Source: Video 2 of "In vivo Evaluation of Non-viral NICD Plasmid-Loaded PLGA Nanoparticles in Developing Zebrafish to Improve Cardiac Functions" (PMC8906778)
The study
The authors make PLGA (biodegradable polymer) nanoparticles, test their toxicity to developing zebrafish, and inject them into the circulation to test delivery of a Notch intracellular domain (NICD) plasmid to the endothelium, including the endocardium.

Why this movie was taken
It belongs to the bio-distribution part, which follows injected particles in the living larva; this file covers the heart, and a companion movie covers the vascular system. Wild-type AB larvae were injected at 48 h post-fertilization through the common cardinal vein with nanoparticles loaded with coumarin-6, a fluorescent dye, so bright signal is meant to report particles. The methods say the particles carried anti-Tie2+Tie1 antibodies; the results text leaves it unclear whether those in this movie did. Single greyscale fluorescence view, 10× per the methods, apparently about 2 h after injection. No clock or scale bar is visible in the two frames supplied; frame interval is not stated. Many frames are repeats (about 29 distinct of 204).

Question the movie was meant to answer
Where are the injected particles in and around the heart, and how, if at all, do they move?

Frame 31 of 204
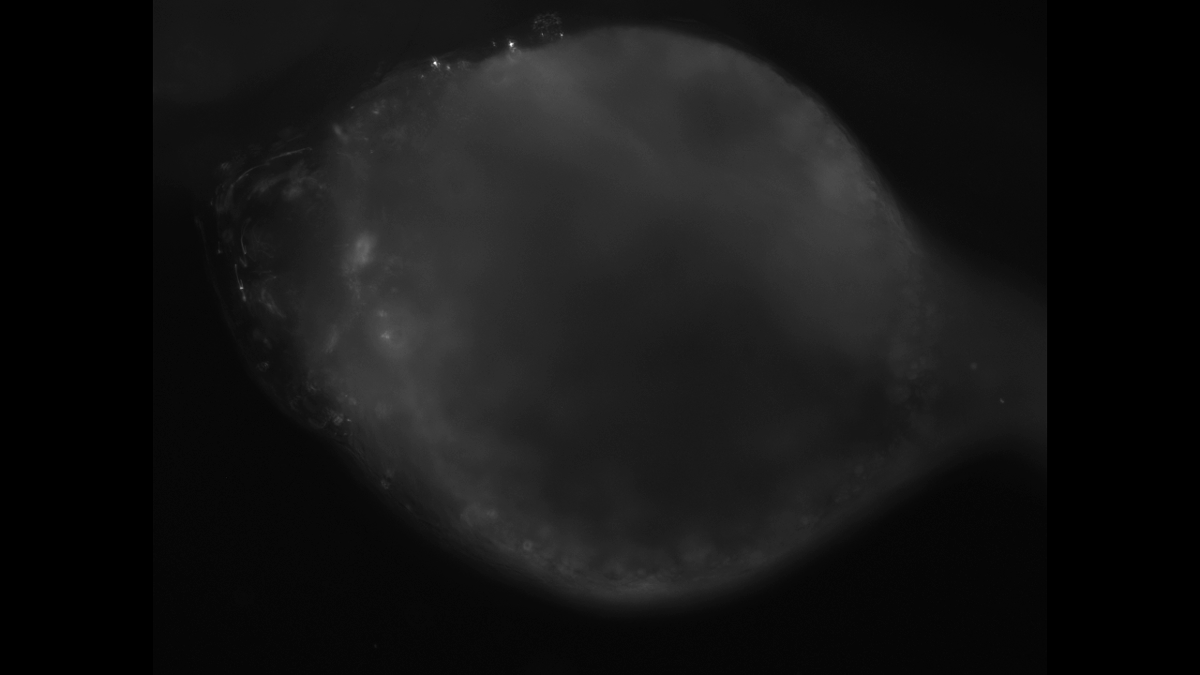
This is a zebrafish larva of about two days, its large yolk sac filling the view and its heart apparently in the pericardial space at the yolk's anterior end. At this age, blood normally returns across the yolk through the common cardinal veins, enters the atrium, passes to the ventricle and leaves through the outflow tract, driven by roughly two or more beats per second (142 per minute in one study, PMC8589177). Endocardium, a specialised endothelium bearing Tie receptors, lines the chambers. Particles injected into the vein should therefore reach the heart within a beat or so. The movie asks whether they still circulate, cling to the heart's lining or lodge elsewhere, including the pericardial fluid.

Coumarin-6 signal is already present around the heart, as small spots and thin curved streaks that follow a rounded contour just inside a faint outer membrane, probably the pericardial wall. The streaks suggest movement during the exposure, but one frame cannot separate particles carried in blood, suspended in pericardial fluid or attached to a beating wall. Brighter, blurred patches lie where the heart meets the yolk, near the venous inflow, and may be particle clusters or cells that have taken them up. The yolk's diffuse glow is probably largely autofluorescence, and dye released from particles could add to it, since coumarin-6 leaves PLGA particles quickly in protein-rich fluid (PMC8399891). Bright specks at the body's edge, with a clump seemingly outside it, may be leaked injectate.

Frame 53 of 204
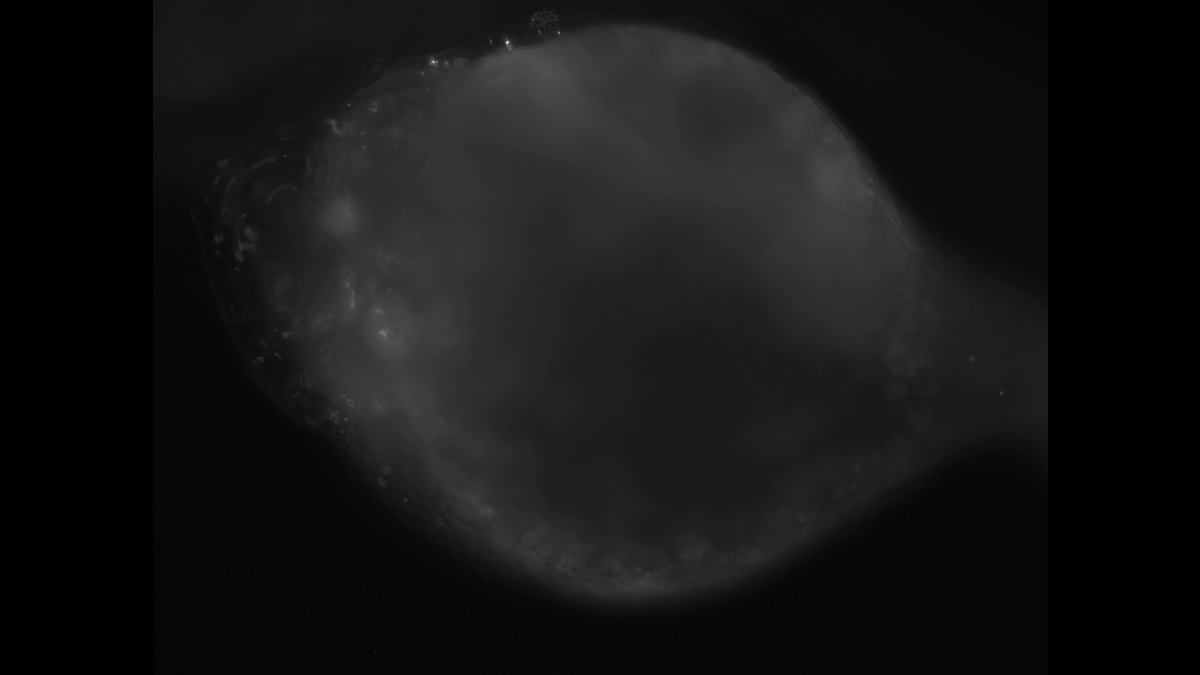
Coumarin-6 particles are moving around the heart region in one rotational sense, which looks more like a stirred fluid than a wall swinging to and fro. Along the outer contour, streaks and points slide away from the head end and turn in toward the yolk. Along the heart–yolk border the motion runs the other way: the elongated deposit climbs the border, shifting and sharpening, and the bright patch ahead of it climbs too, blurs as if also moving in depth, and begins to turn outward. These opposite directions are two limbs of one loop. The patch covers about 6% of the yolk's depth, while specks on the yolk and body edge drift only slightly and together, so whole-larva drift cannot explain it.

The heartbeat is the likely driver, although no chamber outline is visible to show it. Three carriers remain possible: blood in a chamber, pericardial fluid, or a wall caught in one part of its stroke. In other zebrafish work, the heartbeat drives flow of the pericardial fluid and detached cells float in it (PMC6633599). The patch over the yolk stays put relative to the larva, so it is probably on or in non-beating tissue. With frame timing unknown, beat rate cannot be read.

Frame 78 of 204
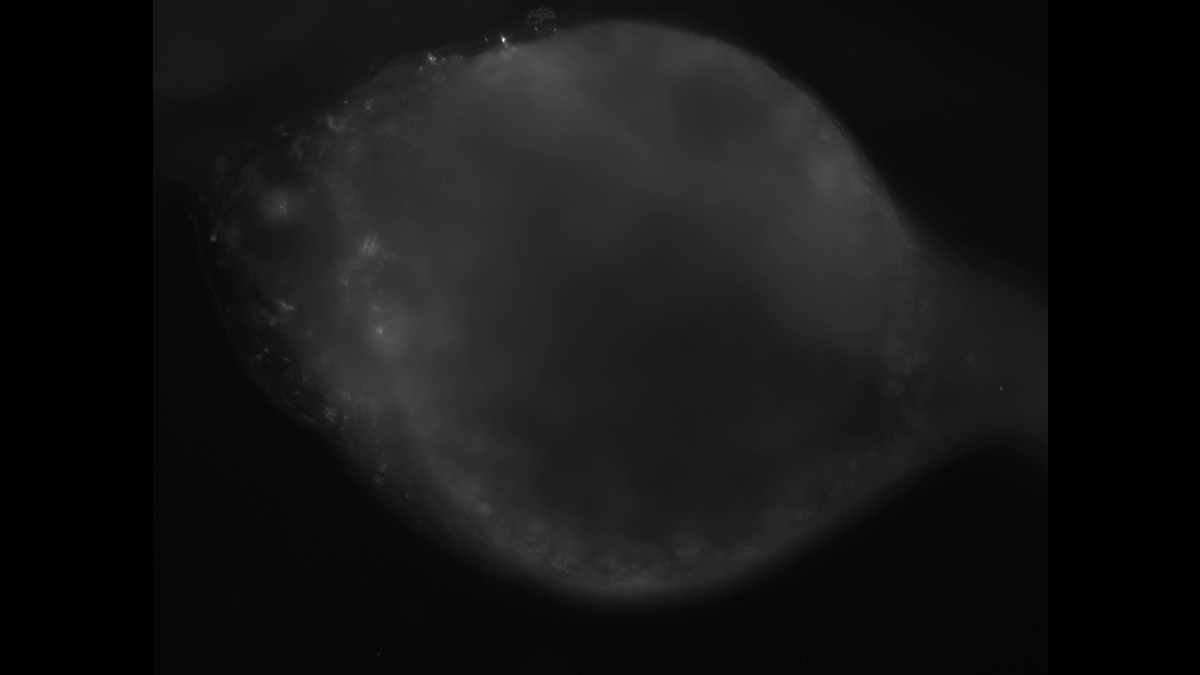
The particle stream keeps circling in the same sense, now carrying the patch across the heart region. The blurred coumarin-6 patch leaves the yolk border and travels outward by about a tenth of the yolk's depth, faster than before. Behind it, the elongated deposit continues up the heart–yolk border, approaching the route the patch took, and gathers into a short, streaked cluster. On the opposite side, a curled cluster slides down the outer contour and turns in toward the yolk. The patch on the yolk stays put, so the larva is not what moves.

The directions differ from place to place only as expected around a loop: up beside the yolk, outward across the top, then down and back inward along the outer contour. Atrium and ventricle contracting in turn would instead push neighbouring regions out and back. The steady advance therefore weakens the idea that the signal is simply fixed to beating wall and favours particles carried in fluid, in a chamber or in the pericardial space. A few sharp points overlie the blurred patch and may lie at another depth. The long peripheral arcs have largely shortened or faded, so that part of the stream probably holds fewer particles in focus. The cell layer remains unresolved.

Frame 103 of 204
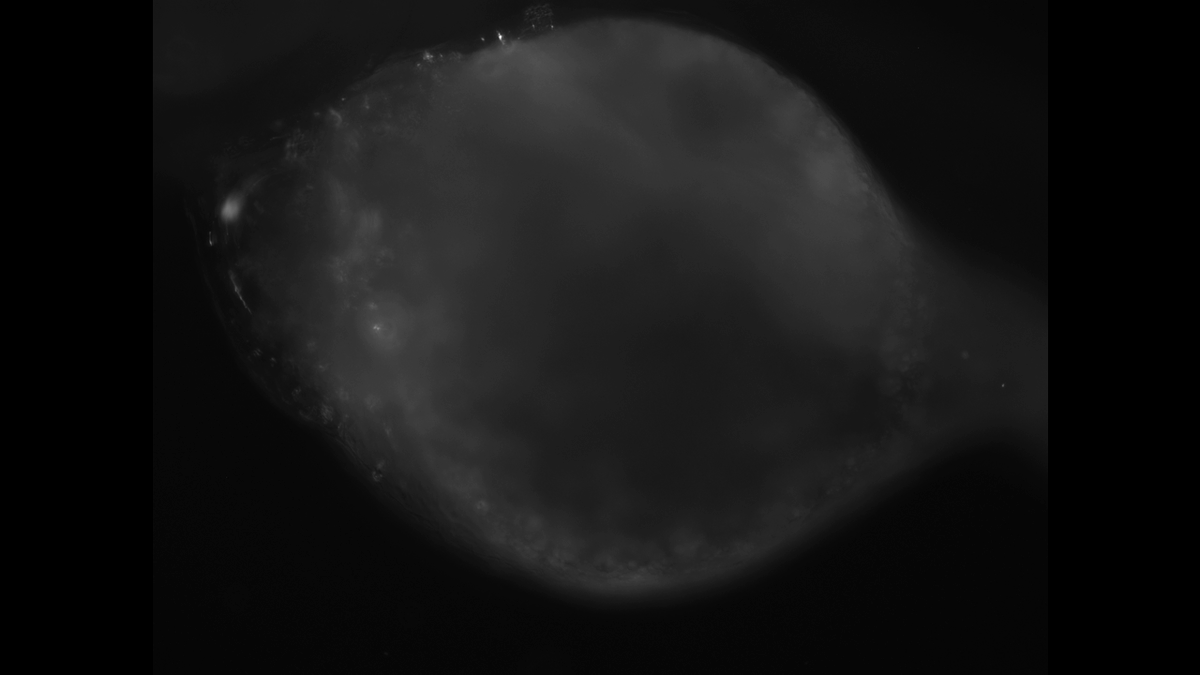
The circulation continues, and the patch is now entering the outer limb of the loop. The coumarin-6 patch crosses the rest of the dark heart region at a fairly even pace, then turns along the outer contour, where it sharpens into a bright spot with a curved tail. It has probably come into focus, so the brightening need not mean more dye. The sharp points that overlay it are left behind, so they were separate particles. Ahead of it, a row of particles slides down the outer contour as a lengthening thin streak, while an earlier cluster swings inward toward the yolk and blends into its glow. On the return side, the striped inflow deposit climbs farther along the heart–yolk border, in steps that are alternately short and long. The yolk patch stays put.

Outer signal moves down as yolk-side signal moves up, which continues the single rotation rather than two walls moving out of step. The patch has now crossed most of the width of the heart region without turning back. That is a long excursion for a point on a beating wall and fits a clump or particle-laden cell carried in fluid. Whether that fluid is blood or pericardial fluid cannot be told from this view.

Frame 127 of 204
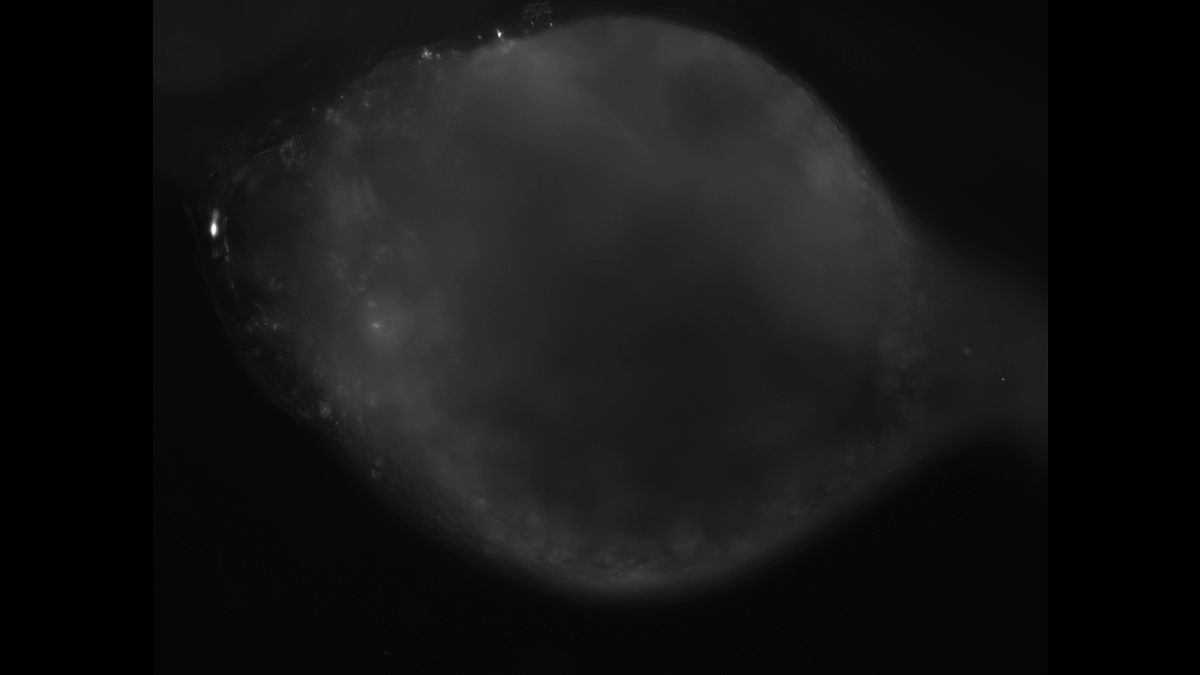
The particles keep circling, and a beat-like rhythm now shows on top of their steady progress. The coumarin-6 patch advances along the outer contour in alternately short and long steps, and its smear alternates between longer and shorter from one captured image to the next. The striped deposit on the yolk side, climbing in the opposite limb, takes its short and long steps in the same images. Two distant groups keeping the same rhythm suggests a common driver, most probably the heartbeat rocking the fluid to and fro while it drifts onward.

The patch covers about half the distance of the preceding interval as it shrinks into a compact, much brighter spot; sharper focus could explain this without any gain of dye. It may be slowing near the wall, or turning partly along the line of sight, which would look like slowing. Farther along the loop, the thin streak slides inward toward the yolk and breaks into several points, so it was a row of particles smeared by motion or defocus. Fine arcs appear beside the patch, and particles on the upper contour sharpen, while the yolk patch stays put.

A wall-bound particle sampled at alternating beat phases should jump between two places; these groups advance along one path instead, which favours transport in fluid.

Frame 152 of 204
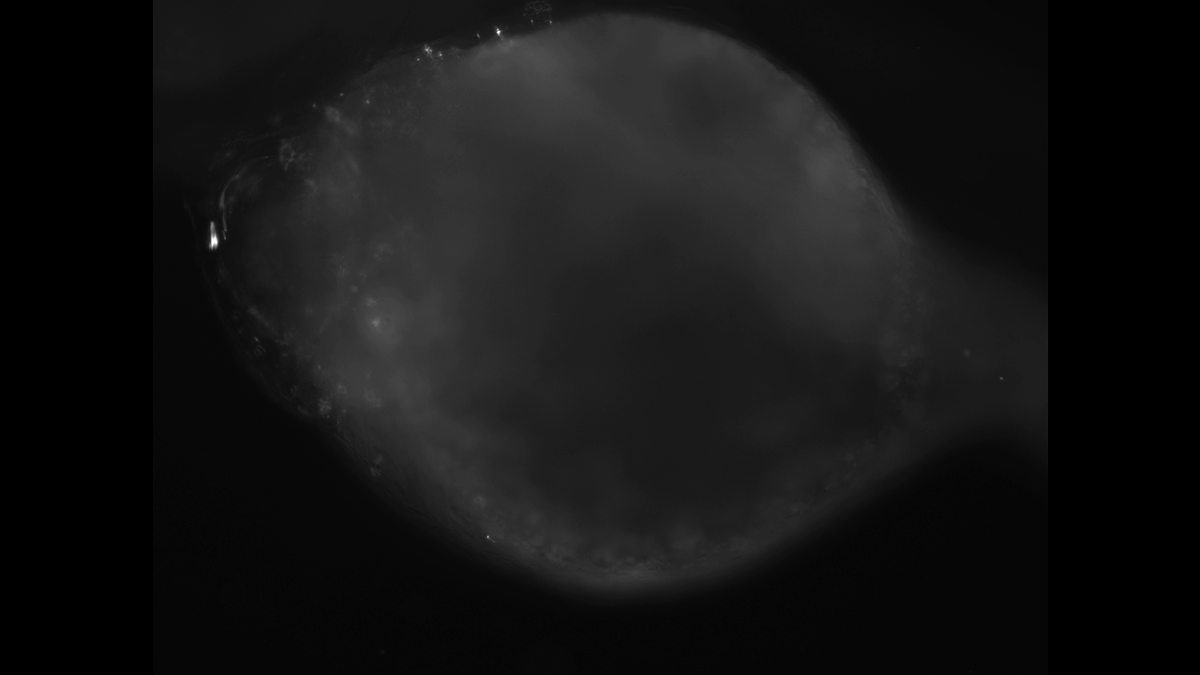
The patch is creeping along the outer limb of the circulation while particles just inside it move faster. The coumarin-6 patch has slowed to about a quarter of the pace at which it crossed the heart region, but it has not stopped: it takes a longer step forward, slips slightly back, then advances again, netting about 2–3% of the yolk's depth. This ratchet fits a beat-driven to-and-fro superimposed on slow drift. It ends with two short prongs, so it probably holds at least two particle groups or particle-laden cells travelling together.

Curved streaks on the upper contour lengthen and slide toward the patch, one passing just inside it, and the streak formerly beside it moves onward and fades. They travel the same way as the patch, but sooner. Slower motion close to an outer wall and faster motion farther in is what flowing fluid does, so the slowing need not mean that the patch has stuck; brief contact with the wall remains possible.

The yolk patch stays put. A new speck appears at the lower yolk edge and sharpens, either arriving there or coming into focus.

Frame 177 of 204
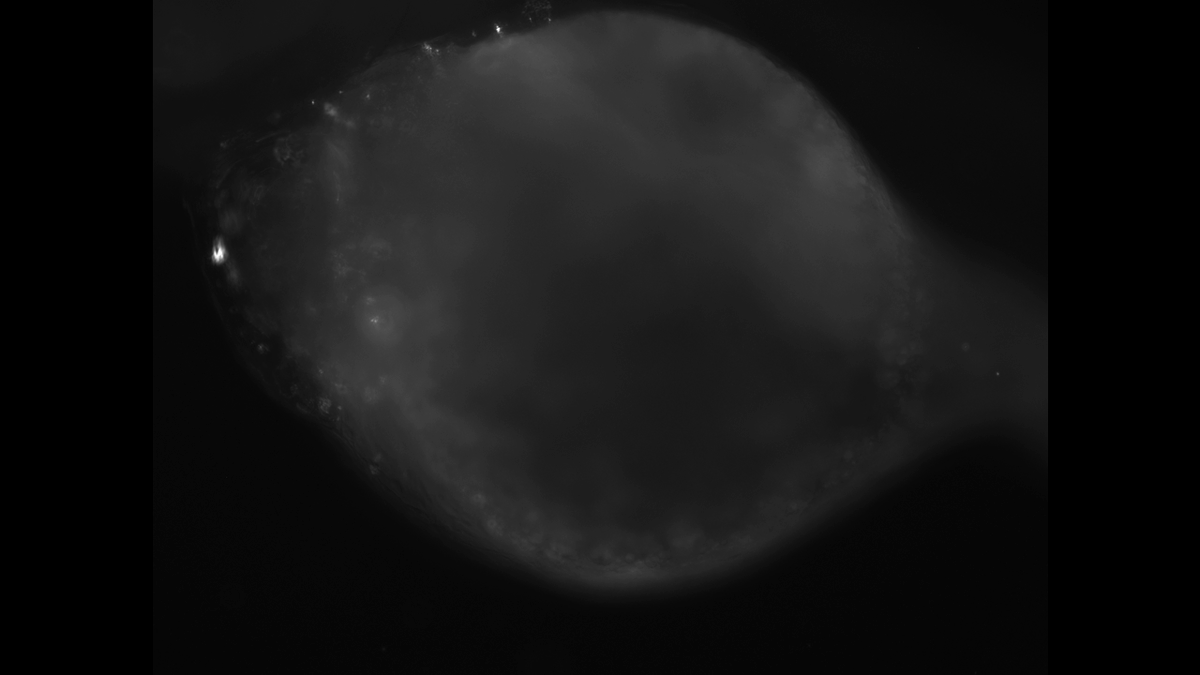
The circulation persists, and the patch continues its slow, stepwise creep along the outer contour. It nets about the same distance as in the interval before, again in alternating short and long steps, and edges slightly inward near the end. Its prongs draw into a broader, notched spot, so the coumarin-6 particle groups remain together. The spot is too bright for its dye content to be compared over time. It has still not retraced its path, so the longer it advances the less it resembles a point on a beating wall; a clump or cell drifting near the wall fits better.

The long streaks on the upper contour shorten and fade, and hazy patches appear just inside the bright spot, both ahead of it and behind it, probably particles at another depth in the same stream. On the lower contour, a compact point close to the outer membrane sharpens while creeping only slightly in the same direction, as expected for a particle in slow fluid next to the wall or loosely held there. Grains at the heart–yolk border and the yolk patch stay put, so some signal in this region is retained while the rest moves past it.

The new speck at the lower yolk edge blurs and fades, so it was not a lasting deposit in view: it drifted on or left focus.

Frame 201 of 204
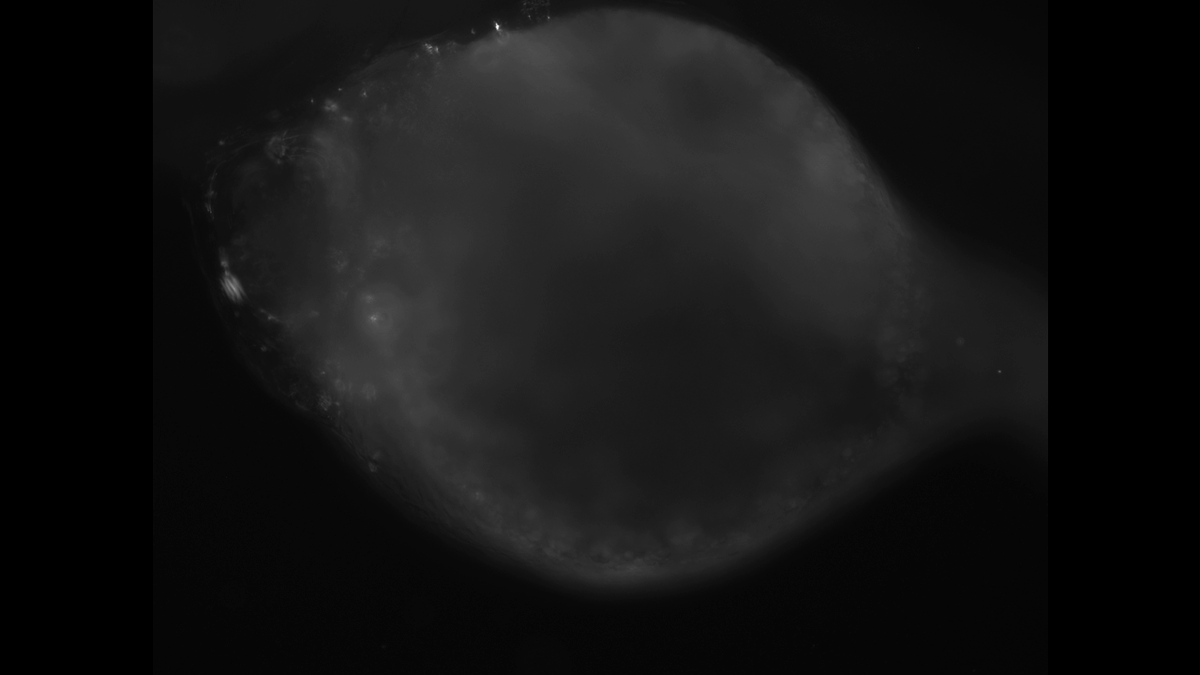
The patch is moving faster again as the stream carries it round toward the yolk. The coumarin-6 patch slides along the outer contour at more than twice its pace in the preceding interval, drawing out into several parallel stripes. These are probably separate particles or particle-laden cells smeared by shared motion, so its dimming need not mean dye loss. It is also broadening, as if leaving focus.

The hazy group just ahead moves the same way, starting sooner; it stretches into a streak, then sharpens into points heading inward toward the yolk, along nearly the same track as the thin streak seen earlier. On the upper contour, a fine streak lengthens and becomes beaded, and arcs appear beside a small ring-shaped deposit that itself creeps slowly in the stream's direction. The yolk patch stays put.

Different particle groups passing through the same places one after another, all in one direction, is the mark of a circulating stream. A wall point should instead return over its own short orbit, and none of the clear groups does. As the movie nears its end, the best reading is that much of the signal around the heart is being carried in fluid kept moving by the heartbeat. Pericardial fluid seems the likelier carrier, because the loop fills the space inside the outer membrane, but blood in a chamber is not excluded, and endocardial binding or uptake remains unproven.

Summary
In a two-day zebrafish larva, blood normally returns across the yolk to the atrium, then passes through the ventricle to the body, so vein-injected particles quickly reach the heart. Coumarin-6 signal lies around the heart and along the yolk from frame 31. From then to frame 201 it circulates in one sense: up the heart–yolk border, outward across the top, down the outer contour and back toward the yolk. One patch follows about two-fifths of the yolk's depth of this loop without turning back. It crosses the heart region fast (frames 53–103), creeps along the outer contour (127–177), then speeds up (201). Other groups pass along the same track before it. From about frame 103, the patch and a deposit on the opposite limb take alternately short and long steps in the same images, probably the heartbeat rocking the fluid as it drifts. Larva and yolk drift only slightly together. Only 29 distinct images were captured at an unknown interval, apparently about two per rhythm cycle, so beat rate and true speed cannot be read.

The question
The movie answers this largely for motion, but not for compartment. Mobile signal circulates around the heart (all frames); other signal is retained on the yolk and as grains at the heart–yolk border (frames 78–201). The one-way loop, shared route and slow creep near the outer membrane favour particles or particle-laden cells carried in fluid over particles fixed to a beating wall. The authors' caption calls them circulating inside the heart. Pericardial fluid, which the heartbeat is known to move (PMC6633599), is my preferred guess, because the loop fills the space inside the outer membrane. In the companion movie, the fastest particles in trunk vessels appear as long streaks, unlike this traceable patch, but slow blood in a chamber is not excluded. Endocardium, myocardium and pericardium cannot be separated, nor particles from released dye (PMC8399891), so endothelial targeting is not shown.

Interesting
1. The stream circulates one way (frames 31–201). Confident in the direction; unsure whether it is pericardial fluid, perhaps reached by leakage during injection, or blood. Blood-cell and endocardial reporters, injection directly into the pericardial space, and a briefly stopped heart would distinguish these.

2. The yolk patch stays fixed relative to the yolk throughout. It could mark uptake by macrophages or scavenging venous endothelium, both known to clear nanoparticles in zebrafish (PMC9665412), or residue from injection. Confident it is retained; its cell type is a guess. Macrophage and vein reporters, macrophage depletion and dye-only injection would test this.

3. Particles near the outer membrane, including the ring-shaped deposit on the upper contour (frames 127–201), creep slowly in the stream's direction while others pass faster. This could be flow slowing at a wall, or weak adhesion. Moderate confidence in the slow creep, low in its cause; high-speed imaging at several depths, with a pericardial marker, would show.

